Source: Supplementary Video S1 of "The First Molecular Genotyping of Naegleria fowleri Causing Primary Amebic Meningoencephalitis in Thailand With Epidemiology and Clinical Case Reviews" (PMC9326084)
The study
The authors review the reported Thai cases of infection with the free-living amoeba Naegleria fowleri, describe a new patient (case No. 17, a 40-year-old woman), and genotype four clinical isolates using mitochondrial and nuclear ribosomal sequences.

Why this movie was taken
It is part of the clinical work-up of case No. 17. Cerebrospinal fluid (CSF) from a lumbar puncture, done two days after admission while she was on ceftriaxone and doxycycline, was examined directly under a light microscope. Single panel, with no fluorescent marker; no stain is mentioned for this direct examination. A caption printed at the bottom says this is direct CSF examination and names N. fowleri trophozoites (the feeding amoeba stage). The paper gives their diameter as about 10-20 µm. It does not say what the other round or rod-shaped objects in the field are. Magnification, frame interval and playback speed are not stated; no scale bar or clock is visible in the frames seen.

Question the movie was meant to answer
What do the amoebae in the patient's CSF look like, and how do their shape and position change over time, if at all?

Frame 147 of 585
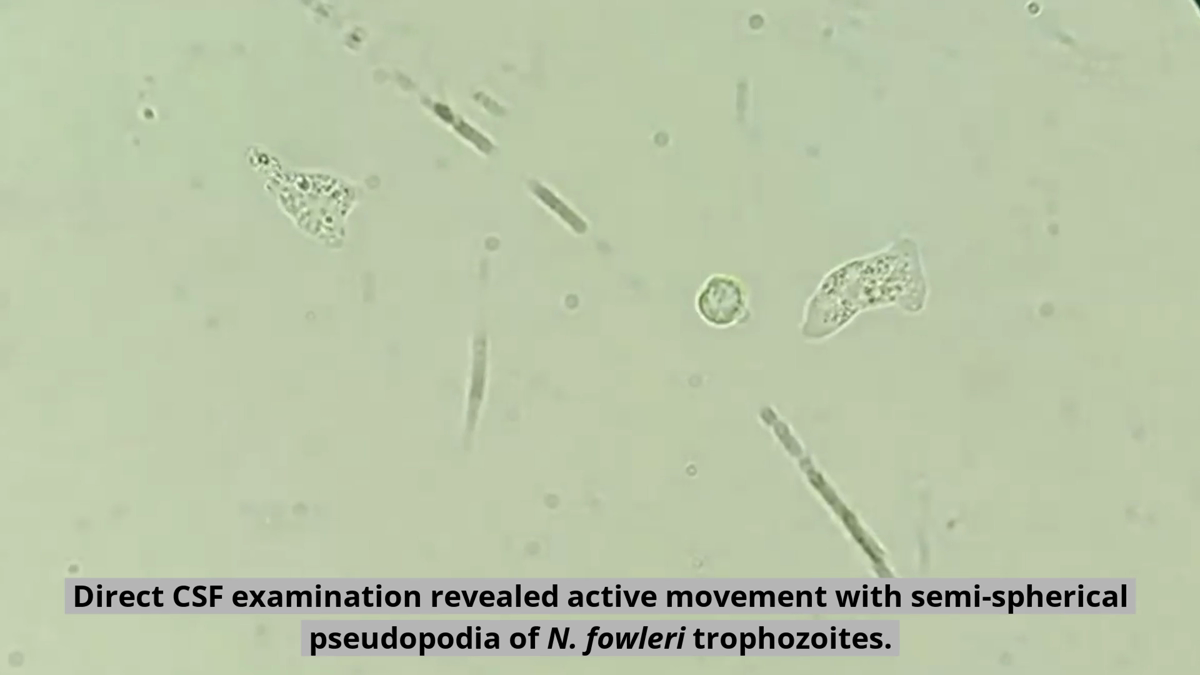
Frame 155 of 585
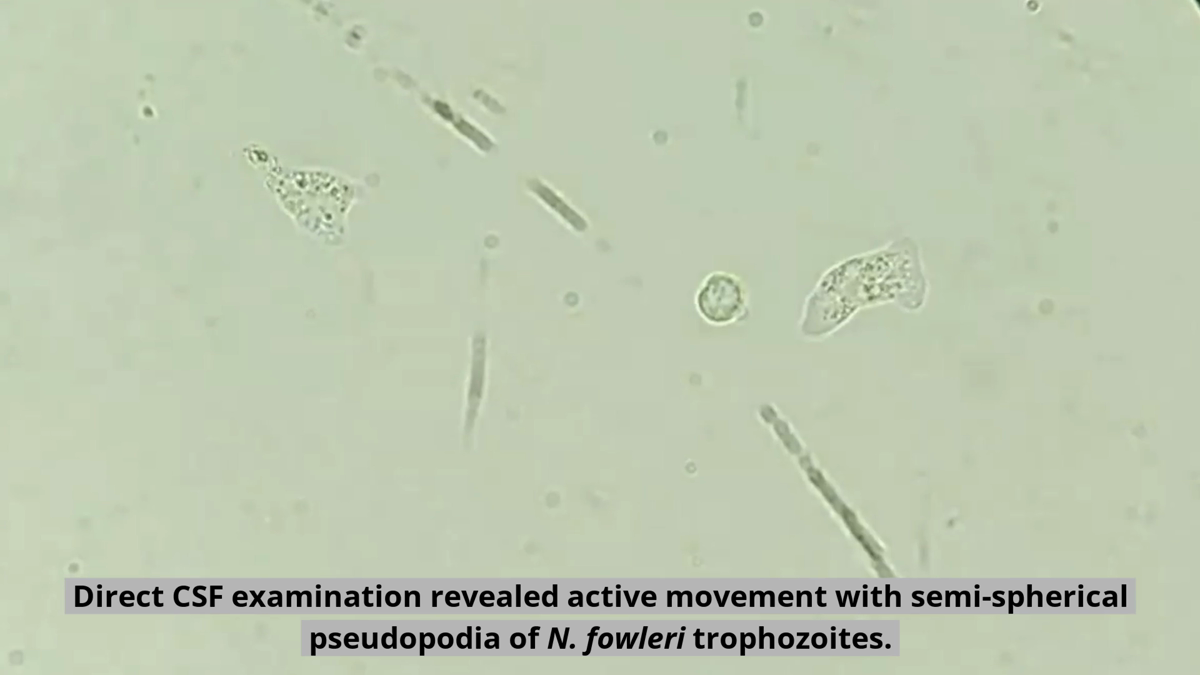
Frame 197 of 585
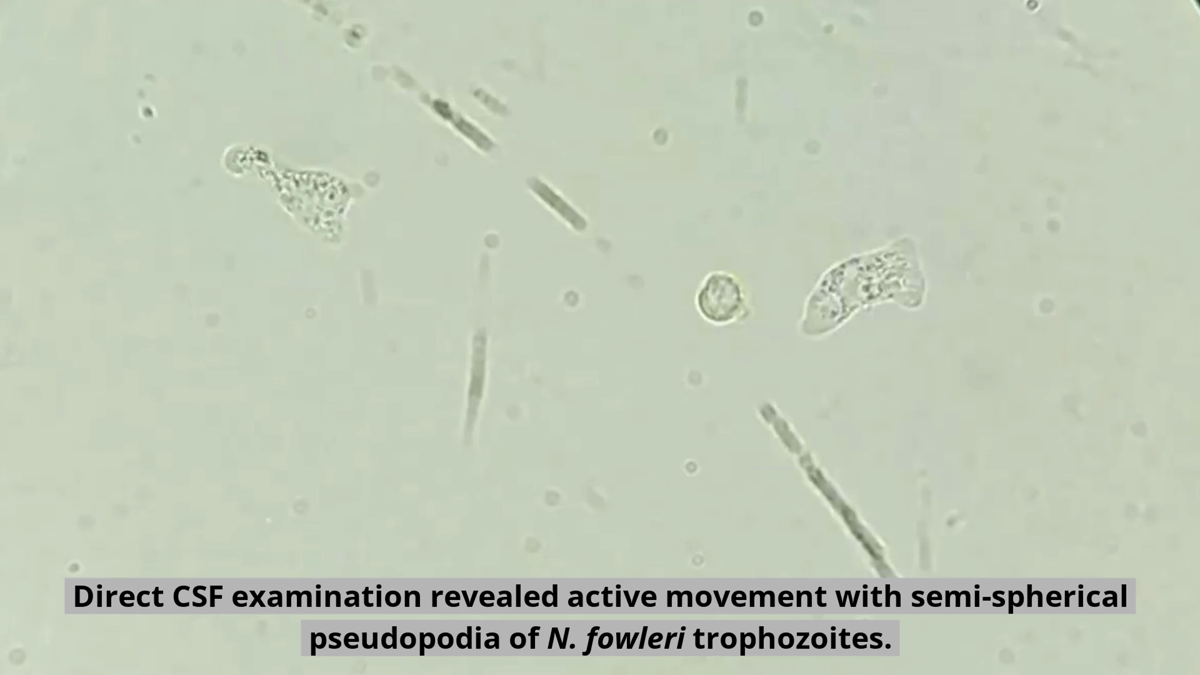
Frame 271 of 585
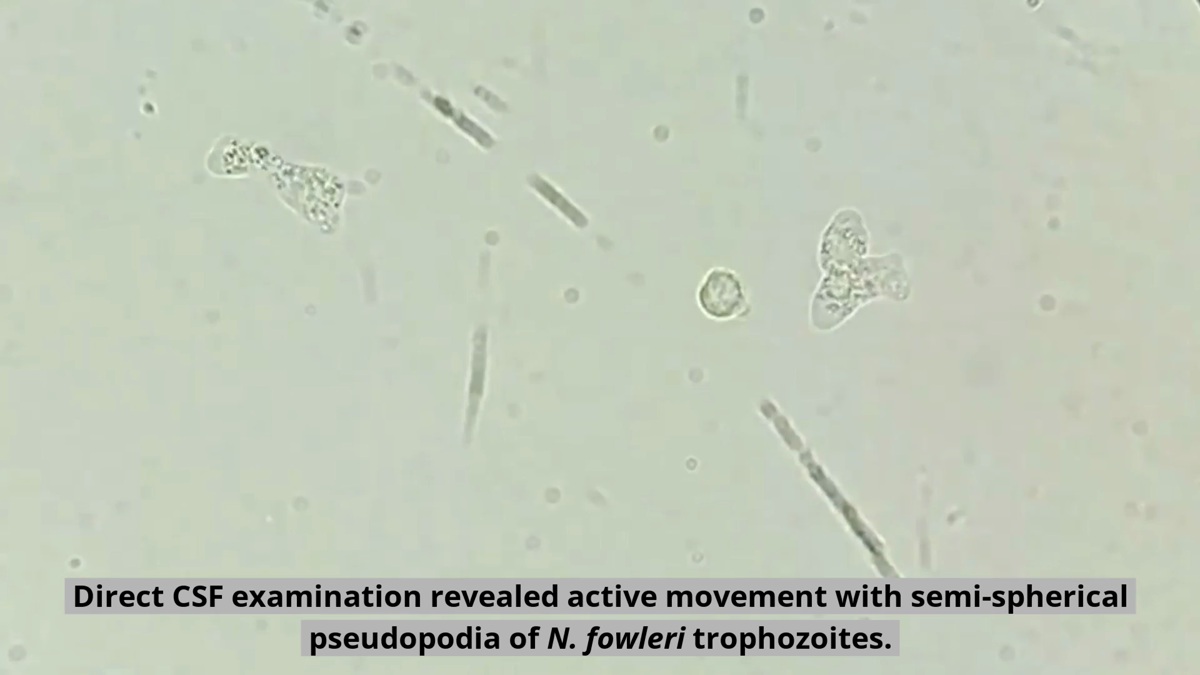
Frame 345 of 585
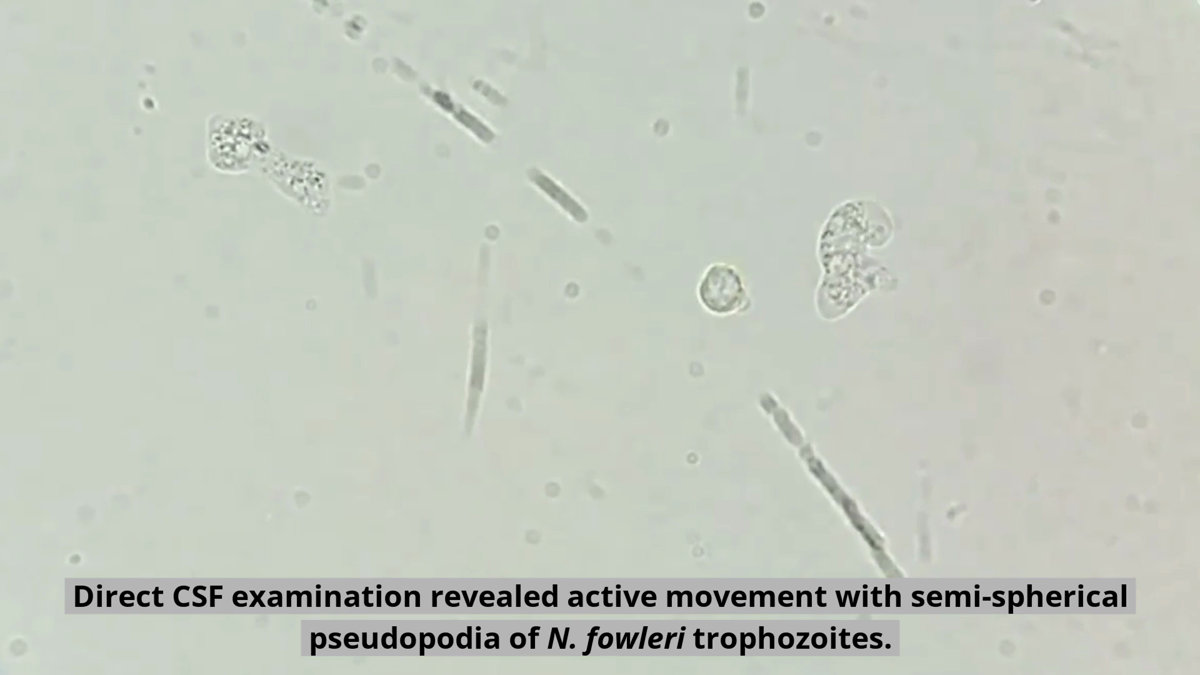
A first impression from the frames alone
Almost the whole cell pours past one fixed point through a neck that never visibly widens. Frames: a small lobe passes the dark knob (117-155). Granules then fill the lobe (217-345), and the old body thins to a strand (368-453). The knob keeps its place relative to the rods, so it goes from marking the tip to marking the rear. The neck stays thin while most of the contents cross it. Established: amoeboid cells can move by pressure-driven cytoplasmic flow. Inference: a local adhesion or stuck particle pins a ring of cortex, so the cell body transfers through it rather than sliding over it. An unconfined amoeba keeping such a tight waist is not explained by the background.

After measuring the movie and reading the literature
Amoeba reverses by pouring past its fixed tail
In one patient's spinal fluid, one of the two Naegleria amoebae in view turned around by pushing a rounded lobe out beside its narrow tail and moving most of itself past a dark spot that stayed put on the slide, through a waist that opened to about twice its starting width and narrowed again when the rear had emptied.

This is one event, in one of the two amoebae in one movie. Two tests went against simple readings. The neck is not constant, as the first reader thought; nor does it widen with flow, as I first thought.

The left amoeba starts stalled and triangular, its narrow tail ending in a dark knob. From about frame 125 a small lobe appears beyond the knob, becomes a clear rounded cap, fills with granules, and the old body shrinks to a stub by about frame 450. After registration to stationary rods, the knob shifts about 4 px while the cell's centroid moves 99 px. Projected area past the knob goes from about 4% to 86% of the cell. Granules move toward it in bouts. So the knob does change from marking the tip to marking the rear. All large frame-to-frame jumps are mainly brightness steps with little shift.

The bridge is 10-12 px wide at budding, 20-30 px during transfer and under 20 px after the rear empties, a rise of 2.1-2.5x across three distinct segmentation settings. Outlines lie outside the true edge, so absolute widths are too large. Between frames 150 and 420 the width is unrelated to transfer rate (rho 0.00), and one segmentation has it narrowest near the fastest flow. The fair statement is that a waist opens once, is roughly kept, then closes. The knob sits at one edge, so a ring centred on it is not what is seen.

I had argued that the second amoeba shows a waist without a knob. Measured, it does not give a clear two-sided waist, so that control is withdrawn.

The source text mentions only active semi-spherical pseudopodia; Figure 1A shows this same cell mid-transfer without comment. The nearest paper I opened, on N. gruberi, describes stalled cells reorienting through a dumbbell in which one end becomes the front and the other the uroid (PMC10646312). There the uroid is lost first; here the old tail persists and the front emerges beside it.

Ordinary reorientation with a locally attached tail is the best account (about 78%). Adhesion, pressure, bleb identity and the nature of the knob are inferred and cannot be tested here. A held cortical ring or transparent debris remains possible. A useful next step is many N. gruberi reversals under interference reflection, measuring waist width against flow and whether the hinge is an adhesion.

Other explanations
(1) Pinned or stiff cortical ring at the knob (first reader). For: fixed knob, waist held within about 17-31 px during main transfer, width unrelated to flow rate. Against: opens about 2x at the start and closes at the end, and the knob is on one edge. A ring that opens once and is then held is not excluded. My earlier argument that the second cell makes a knobless waist failed on measurement. About 13%.
(2) Squeezing through unseen debris. For: the fluid holds many particles and rods, and a fixed waist would fit. Against: no object visible beside the bridge; a transparent obstacle cannot be excluded. About 8%.
(3) Division. Against: the rear empties to a stub. Under 1%.
(4) Drift or splice artefact: excluded as cause of the fixed knob and transfer.

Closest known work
Nearest: PMC10646312 (opened by passages), N. gruberi. Same: stall, transient dumbbell, one end shrinks into the uroid and the other becomes the front, cytoplasmic streaming. Differs: cultured non-pathogenic species; dumbbell follows front splitting and loss of the uroid; protrusions said not to look like blebs; no fixed marker or waist width in passages read. Left as new: one N. fowleri cell in patient fluid in which the new front emerges beside a tail that persists and stays fixed.
PMC12687775 (opened) and PMC13598255 (passages): blebs and lamellar protrusions in N. gruberi, unconfined and confined; no such transfer in passages read.
PMC9986612 (passages): membrane markers in Amoeba proteus; warns a substrate-side marker may just be stuck to the substrate.
PMC8253594 (passages): myosin-rich necks of leader blebs in confined melanoma cells.
PMC4328143 (passages): belt-like cortical constriction in stable-bleb cells.
PMC12139777 (opening passages): contractile actin-myosin networks in Naegleria.
No exact match seen in the literature searches; older amoeba literature outside open access was not reachable.

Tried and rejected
My claim that the neck widens with flow: rejected (rho 0.00). My claim that the second amoeba shows a knobless waist: not supported; the bottleneck measure failed, and row widths rise from lobe into body with no clear two-sided minimum at 232-284, because its other arm merges with the lobe base; a notch is visible by eye only. Minimum cross-section before budding measures taper. First full-stack load ran out of memory. Drift and splice explanations rejected.

